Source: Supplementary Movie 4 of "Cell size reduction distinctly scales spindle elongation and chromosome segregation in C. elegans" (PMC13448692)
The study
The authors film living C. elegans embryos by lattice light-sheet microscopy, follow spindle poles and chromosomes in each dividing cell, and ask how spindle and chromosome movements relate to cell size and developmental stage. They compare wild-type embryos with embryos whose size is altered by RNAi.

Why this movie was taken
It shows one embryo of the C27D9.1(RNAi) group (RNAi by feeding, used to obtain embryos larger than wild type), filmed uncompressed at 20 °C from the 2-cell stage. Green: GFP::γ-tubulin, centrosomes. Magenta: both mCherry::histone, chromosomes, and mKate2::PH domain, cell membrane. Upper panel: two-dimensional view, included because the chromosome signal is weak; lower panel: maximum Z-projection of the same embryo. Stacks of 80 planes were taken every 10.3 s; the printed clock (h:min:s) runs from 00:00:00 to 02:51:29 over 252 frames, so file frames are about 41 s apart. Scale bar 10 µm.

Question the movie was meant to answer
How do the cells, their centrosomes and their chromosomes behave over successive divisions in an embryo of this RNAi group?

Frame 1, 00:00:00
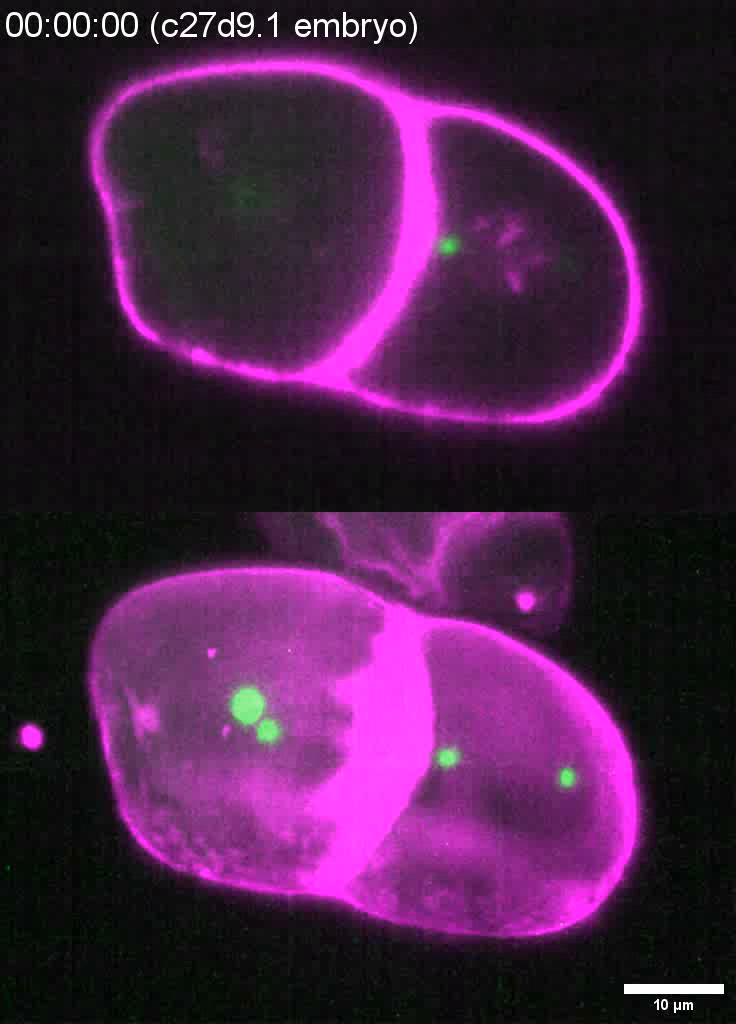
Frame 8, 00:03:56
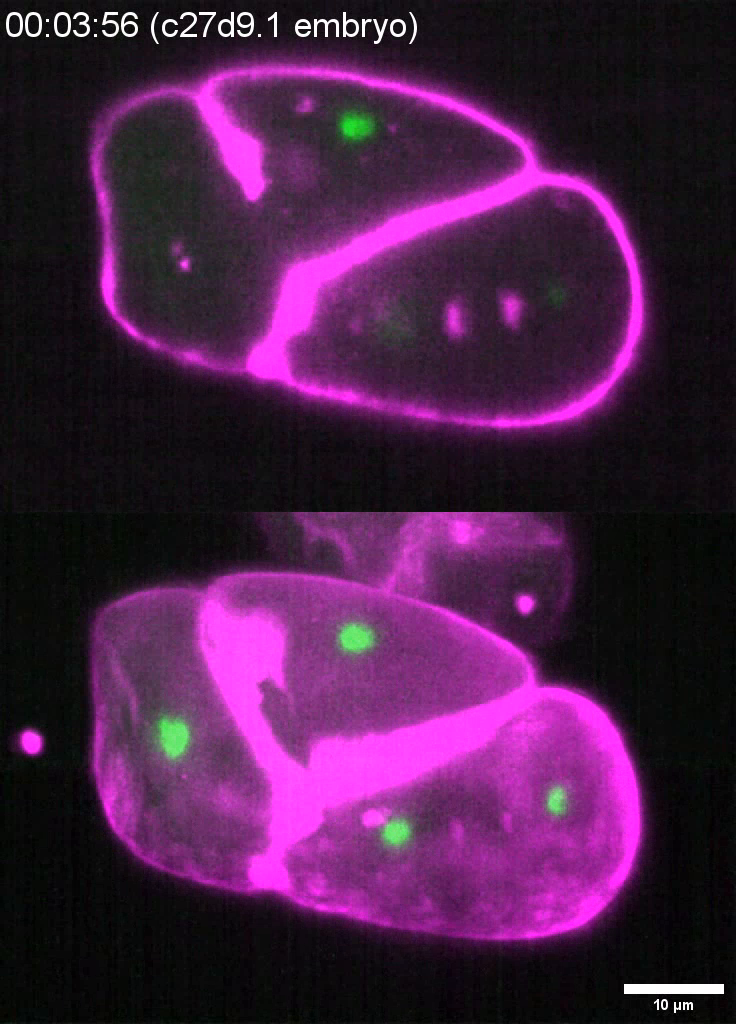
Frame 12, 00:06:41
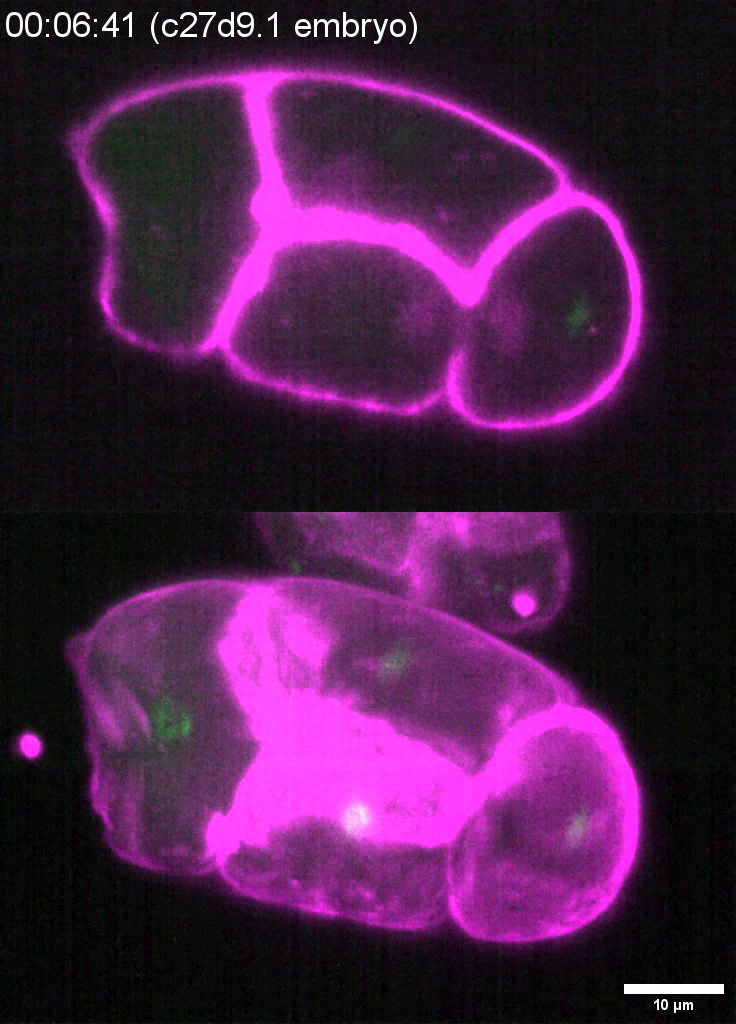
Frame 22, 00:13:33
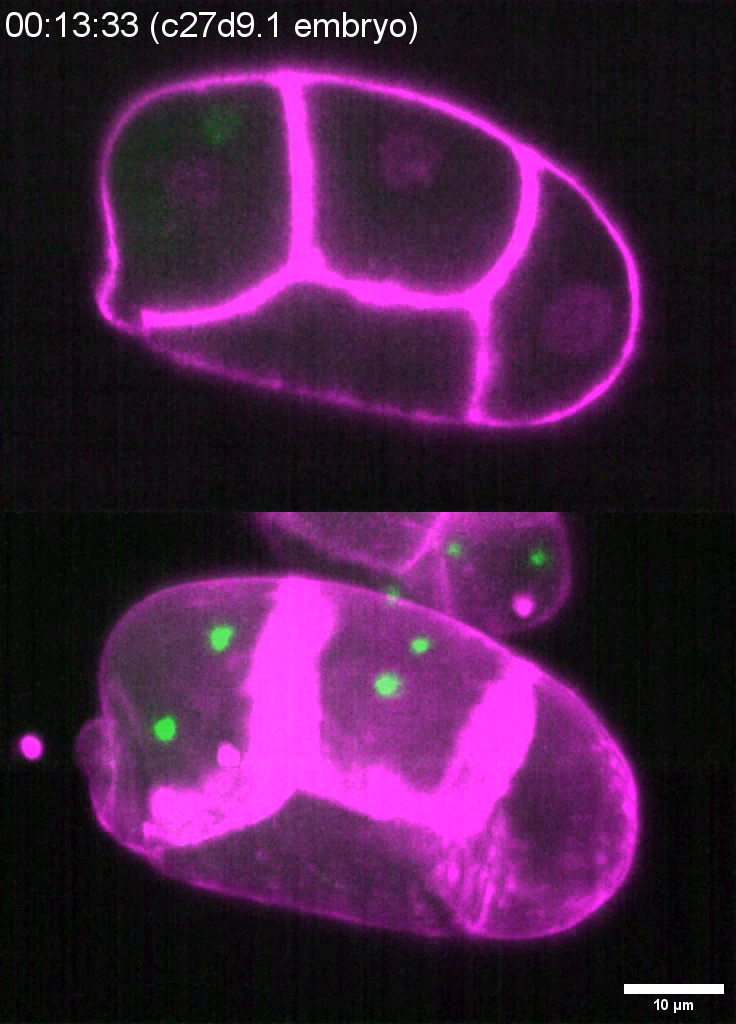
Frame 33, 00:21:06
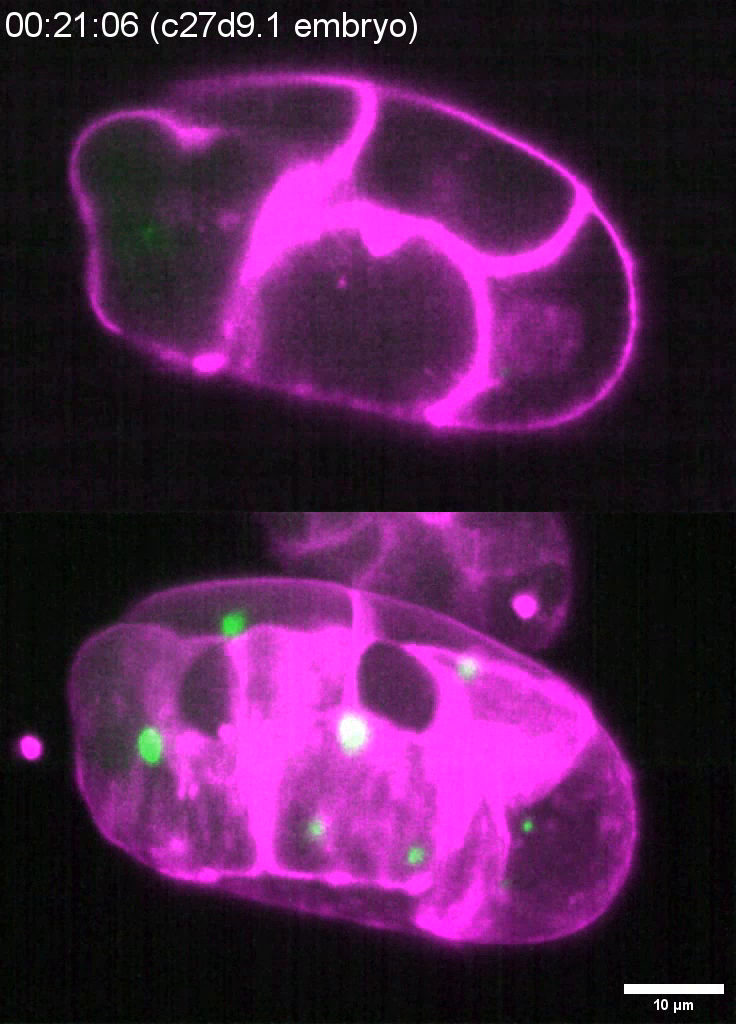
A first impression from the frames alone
Pole shortening before anaphase is absent in P1 and P2 but strong in somatic cells and in P3. In projection P1 holds about 12 µm and P2 about 9 µm until chromosomes split. EMS goes from about 10 to 8.5 µm, MS, E and C from about 9 to 7, the anterior AB cell from 10 to 7, and P3 from about 9.5 to 5. Pole spacing in prophase is set largely by the nucleus, while metaphase length depends on the spindle and on cortical pulling. My inference is that strong cortical pulling keeps early germline poles apart, and that P3 has lost this or has a nucleus large relative to its spindle. Tilt in depth could mimic any single case, and short phases could be missed in P1.

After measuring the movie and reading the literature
Germline spindles shorten too, like other cells
In early worm embryos the two spindle poles move closer together as the nucleus breaks down; the early germline cells, said to lack this, did it in all four cases that could be measured, although the first of them re-lengthens before its chromosomes separate.

As a C. elegans blastomere enters mitosis, its centrosomes sit on opposite sides of the nucleus. When the nucleus breaks down they come together, then separate through metaphase and anaphase. The finding says P1 and P2 skip the inward step while somatic cells and P3 show it strongly.

Some needed tests could not be run. P2 and P3 were measurable only in the main movie, AB could not be measured beside P1, and cortical pulling was not perturbed.

The inward step is real; the germline exception is not. It occurs in 4 of 4 measurable P1/P2 mitoses. In the main movie P1 goes from 12.1 to 10.3 µm and P2 from 10.3 to 8.2 µm, falls of 15 and 20%. EMS, MS, E, C and an anterior AB-lineage cell fall by 20-31%, so P2 matches MS. Both germline minima have the two poles visible in the single plane. Tilt only shortens projected spindles, so earlier tilt could only hide shortening.

Wild type films P1 from early prophase: 11.5 µm, 9.6 µm as the nucleus disperses with both poles in plane, then 10.9 µm before anaphase. In ani-2, P1 drops from 9.5 to 8.3 µm.

P3's 46% fall is partly geometry. At its shortest only one pole is in plane and the plate lies far from the projected midpoint. Assuming a perpendicular central plate, I infer about 6.2-7.4 µm, a fall of roughly 20-33%, like other cells.

Some measurements lean the other way. P1 has the smallest fall in the main movie and a smaller one than EMS in ani-2 (12 versus 17%). It regains nearly all its length before anaphase, and in ani-2 more than all. Comparing only start and late metaphase therefore suggests no change. I infer a 2-cell-stage property. The authors' C27D9.1 averages show the 2-cell curve near its minimum from the start and then rising, while the 4-cell curve dips until about -60 s (wild type). Those averages mix AB and P1, and begin only ten frames before anaphase. One somatic C27D9.1 AB trace also dips modestly.

The passages read do not compare P cells with somatic cells, and a referee asked for lineage-level values. Inward pulling by kinetochores is documented in one-cell embryos lacking TPXL-1; here the cause is untested. Lost cortical pulling in P3 has no support. What remains is ordinary and already plotted by stage. Limits: one embryo per condition, projections, 41 s sampling.

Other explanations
1. Shortening truly absent in P1 and P2. Against: 4 of 4 measurable cases shorten, 12-20%. About 0.03.
2. P1 shortens less because germline cortical pulling is stronger. For: P1 is lowest in the main movie and below EMS in ani-2, and re-extends early. Against: P2 equals MS (20%); one somatic AB trace has a similarly small dip. No force perturbation. About 0.15.
3. P3 specially loses pole separation. For: largest projected fall. Against: plate geometry gives about 20-33%, close to E and the AB-lineage cell. n = 1. About 0.1.
4. All shortening is tilt. Against: in-plane poles at the P1 minima; the authors' 3D-tracked averages also fall. Could still inflate individual somatic values. About 0.03.
5. Kinetochore-coupled pulling draws the poles inward at nuclear breakdown: compatible with one-cell work, not tested here.

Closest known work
Nearest: PMC13448692 (source, opened): the same pre-anaphase dip, 3D, averaged by stage, in WT and C27D9.1; no P-lineage comparison seen. PMC13148335 (opened, passages): in one-cell embryos without TPXL-1, kinetochores held in a depolymerization-coupled state pull poles inward after nuclear breakdown, suppressed by preventing outer kinetochore assembly; same direction of motion, but a perturbation and the one-cell stage. PMC8774166 (review, opened, passages): nuclear diameter may set initial spindle length; no P-lineage data in the passages read. PMC12621997 (abstract only, not opened): polarity-regulated anaphase A asymmetry, a different phase. What is left as new: only per-cell values for P1, P2 and P3 from single embryos, which show no germline exception.

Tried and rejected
Frames 1-100 of the main movie are not duplicates; frames 1-3 are closer in time by the printed clock. Centroid noise ≤0.1 µm against changes of 1.2-4.3 µm. P2 in WT and ani-2: projected lengths about 5.5-8 µm, steep tilt, rejected. P3 in WT: projected spacing only about 4 µm near f90, steep tilt; P3 in ani-2: cells too crowded to assign; both rejected. AB in WT and ani-2 rejected for tilt. The P3 correction assumes a perpendicular central plate. Whether P3's nucleus is large for its spindle was not measured.

